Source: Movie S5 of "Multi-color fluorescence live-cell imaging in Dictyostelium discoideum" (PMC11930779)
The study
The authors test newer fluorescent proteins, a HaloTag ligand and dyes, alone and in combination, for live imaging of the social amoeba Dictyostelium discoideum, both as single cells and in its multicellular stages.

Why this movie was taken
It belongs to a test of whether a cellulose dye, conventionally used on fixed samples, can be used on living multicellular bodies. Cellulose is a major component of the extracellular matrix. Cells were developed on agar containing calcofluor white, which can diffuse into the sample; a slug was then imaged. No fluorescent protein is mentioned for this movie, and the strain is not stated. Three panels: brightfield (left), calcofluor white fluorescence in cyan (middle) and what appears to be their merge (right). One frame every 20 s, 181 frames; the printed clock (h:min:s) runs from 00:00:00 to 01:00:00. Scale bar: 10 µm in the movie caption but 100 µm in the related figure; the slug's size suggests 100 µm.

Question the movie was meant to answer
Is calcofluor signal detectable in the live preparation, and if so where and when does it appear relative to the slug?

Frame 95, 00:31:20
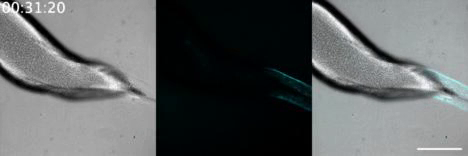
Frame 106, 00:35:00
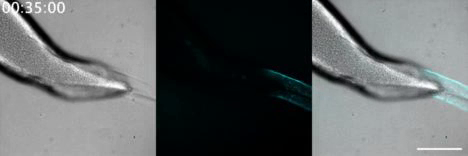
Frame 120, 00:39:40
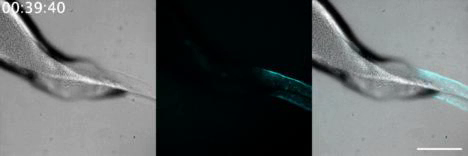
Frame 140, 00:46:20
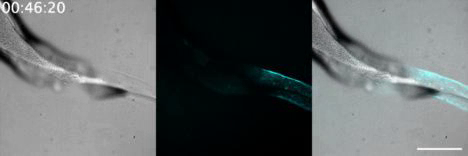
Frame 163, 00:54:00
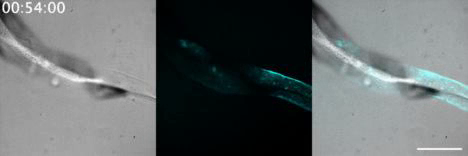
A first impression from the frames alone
The rear stays pinned while the body leaves, stretching the slug into a long cord of nearly uniform width. Seen: the rear point hardly moves while the grainy mass ahead streams forward; a wedge becomes a ridge and then a thin cord that still has grain at the end. Established: slugs normally move as cohesive units, shedding some cells and sheath behind. Inference: trailing cells may adhere to, or be trapped in, collapsed matrix while cell-cell adhesion holds the cord together under tension, or cells may crawl in file along the old track. Either would be a useful natural test of tissue cohesion against anchorage. Damage from dye or repeated excitation, or a rear-specific poorly motile cell population, could also produce laggards.

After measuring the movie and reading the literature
Slug's rear moves on, leaving motionless cord
In the one slug filmed, the living rear is not pinned: it keeps withdrawing, at times lagging the cells ahead, and most of the cord behind it is a motionless remnant, probably collapsed slime sheath.

First, what cannot be tested: there is one slug, no cell marker, no severing, and no undyed control. Cause is open.

A migrating Dictyostelium slug secretes a cellulose-containing sheath and walks out of it. The first reader thought this slug's rear stayed stuck while the body left, stretching into a cord. The shape change is real: a wedge becomes a ridge, then a cord about 5 pixels wide whose right-hand end is fixed, with no stage drift.

The fixed end is not the rear of the living mass. Live cells give brightfield a flickering grain, about 6 grey levels between frames against 1.1 on agar. The back edge of that flicker moves forward in 5 of 5 windows between frames 95 and 166, by all five ways of defining it, at 1.2-1.8 pixels per frame. Behind it the ridge flickers no more than agar and keeps nearly the same pattern. Those positions flickered before the edge passed and are not saturated.

The withdrawal is not perfectly uniform, and this counts partly for the reader. With the static image removed, grain near the edge was slower than grain ahead in 2 of 4 measurable windows (by 0.39 and 0.25 pixels per frame, intervals excluding zero) and not in the other 2. Simulated uniform motion beside a static ridge gave no false lag. The living tail is also thinner late, and after frame 165 the edge nearly stalls, with bright nodules that barely move. So the tail may be drawn out modestly as it goes, and some immobile cells may stay behind. Sustained stretching from a fixed rear between frames 95 and 165 is excluded; a lag is not.

What the ridge is made of is inferred. The slug sits on inverted agar in liquid paraffin, and dye signal at some sites beside the ridge rises around the time cells leave, though it starts earlier and varies between sites. Collapsed sheath under a water-oil surface fits best.

The paper's Fig. 11A shows the cord at 40 minutes, but the passages read do not discuss it. Material left behind in slug trails is known. The stlB mutant, whose slug breaks and whose posterior does not move off, is a genuine staying rear and differs. The only remainder is an intermittent lag, of unknown cause, in one slug. The pinned-rear reading is not real.

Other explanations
1. Cohesive tail stretched from a rear fixed in place, frames 95-165: about 4%. For: the right end of the ridge is fixed. Against: the living edge moves forward about 104 px in 5 of 5 windows.

2. Living tail drawn out modestly while it withdraws: about 55% as an addition to the best explanation. For: lag in 2 of 4 windows, late thinning. Against: no lag in 2 of 4 windows; taper length to 28 px width goes 50, 60, 63, 57, 63, 69, 60 px over frames 96-144 without steady growth. The cause (sheath friction, poorly motile rear cells, shedding) is untested.

3. Some immobile, dead or shed cells in the ridge: about 30%. For: near-static nodules after frame 165, slow displacement of 0.09-0.26 px/frame at s=40-60 in frames 169-181; shed cells are known in trails. Against: no cell marker; folds would look alike. Fine texture after passage fell at 4 of 7 sites and rose at 3 of 7, so it cannot decide.

4. Cells crawling in file along the static part: about 3%. Displacement there is about zero.

5. Dye or light damage slowing the rear: about 10%, no control. Body grain moved 0.8-1.0 px/frame early at most positions and 1.1-1.5 later, so no general slowing; a rear-only effect is untested.

6. Codec freezing: about 3%. Same positions flickered earlier.

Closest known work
Nearest: PMC4627915 (opened) says prestalk cells are left behind in the slime trail as a slug moves. Same: material stays in the trail while the slug goes on. Different: no rear imaging, no cord.
PMC5890168 (opened): Sentinel cells are shed in the slime sheath. No rear mechanics.
PMC2726288 (opened): stlB- slugs are long and thin and break up, and the posterior part does not move off. A real case of a rear that stays; here the living edge keeps moving to about frame 165.
PMC6345914 (opened): same inverted-agar, liquid-paraffin mounting, with free movement and normal development. No trail collapse in passages read.
PMC2845816 (opened): nothing on a trailing cord in passages read.
PMC11930779 (source, opened): same slug in Fig. 11A, no comment.
Left as new: only an uncaused, intermittent lag of the rear in one slug.

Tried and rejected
Phase correlation of the background gave shifts up to 38 px; rejected as low-texture failure because speck matching gave zero. Grain velocity without removing the static image fell toward zero at the rear, partly from static ridge in the window; the corrected measure still leaves a lag in 2 of 4 windows. My own claim of matching speeds throughout was rejected on that count. Flicker threshold 5 failed to find the edge. Edge fits after frame 165 disagree in sign. The velocity comparison in frames 156-167 had too few frames; an overlapping earlier window (151-166) showed the slowest grain at the edge, -1.04 against -1.47 to -1.60 ahead. Texture before and after passage was inconclusive. Two scripts crashed and were rerun. Nine searches found no paper on a pinned slug tail or bright cord.

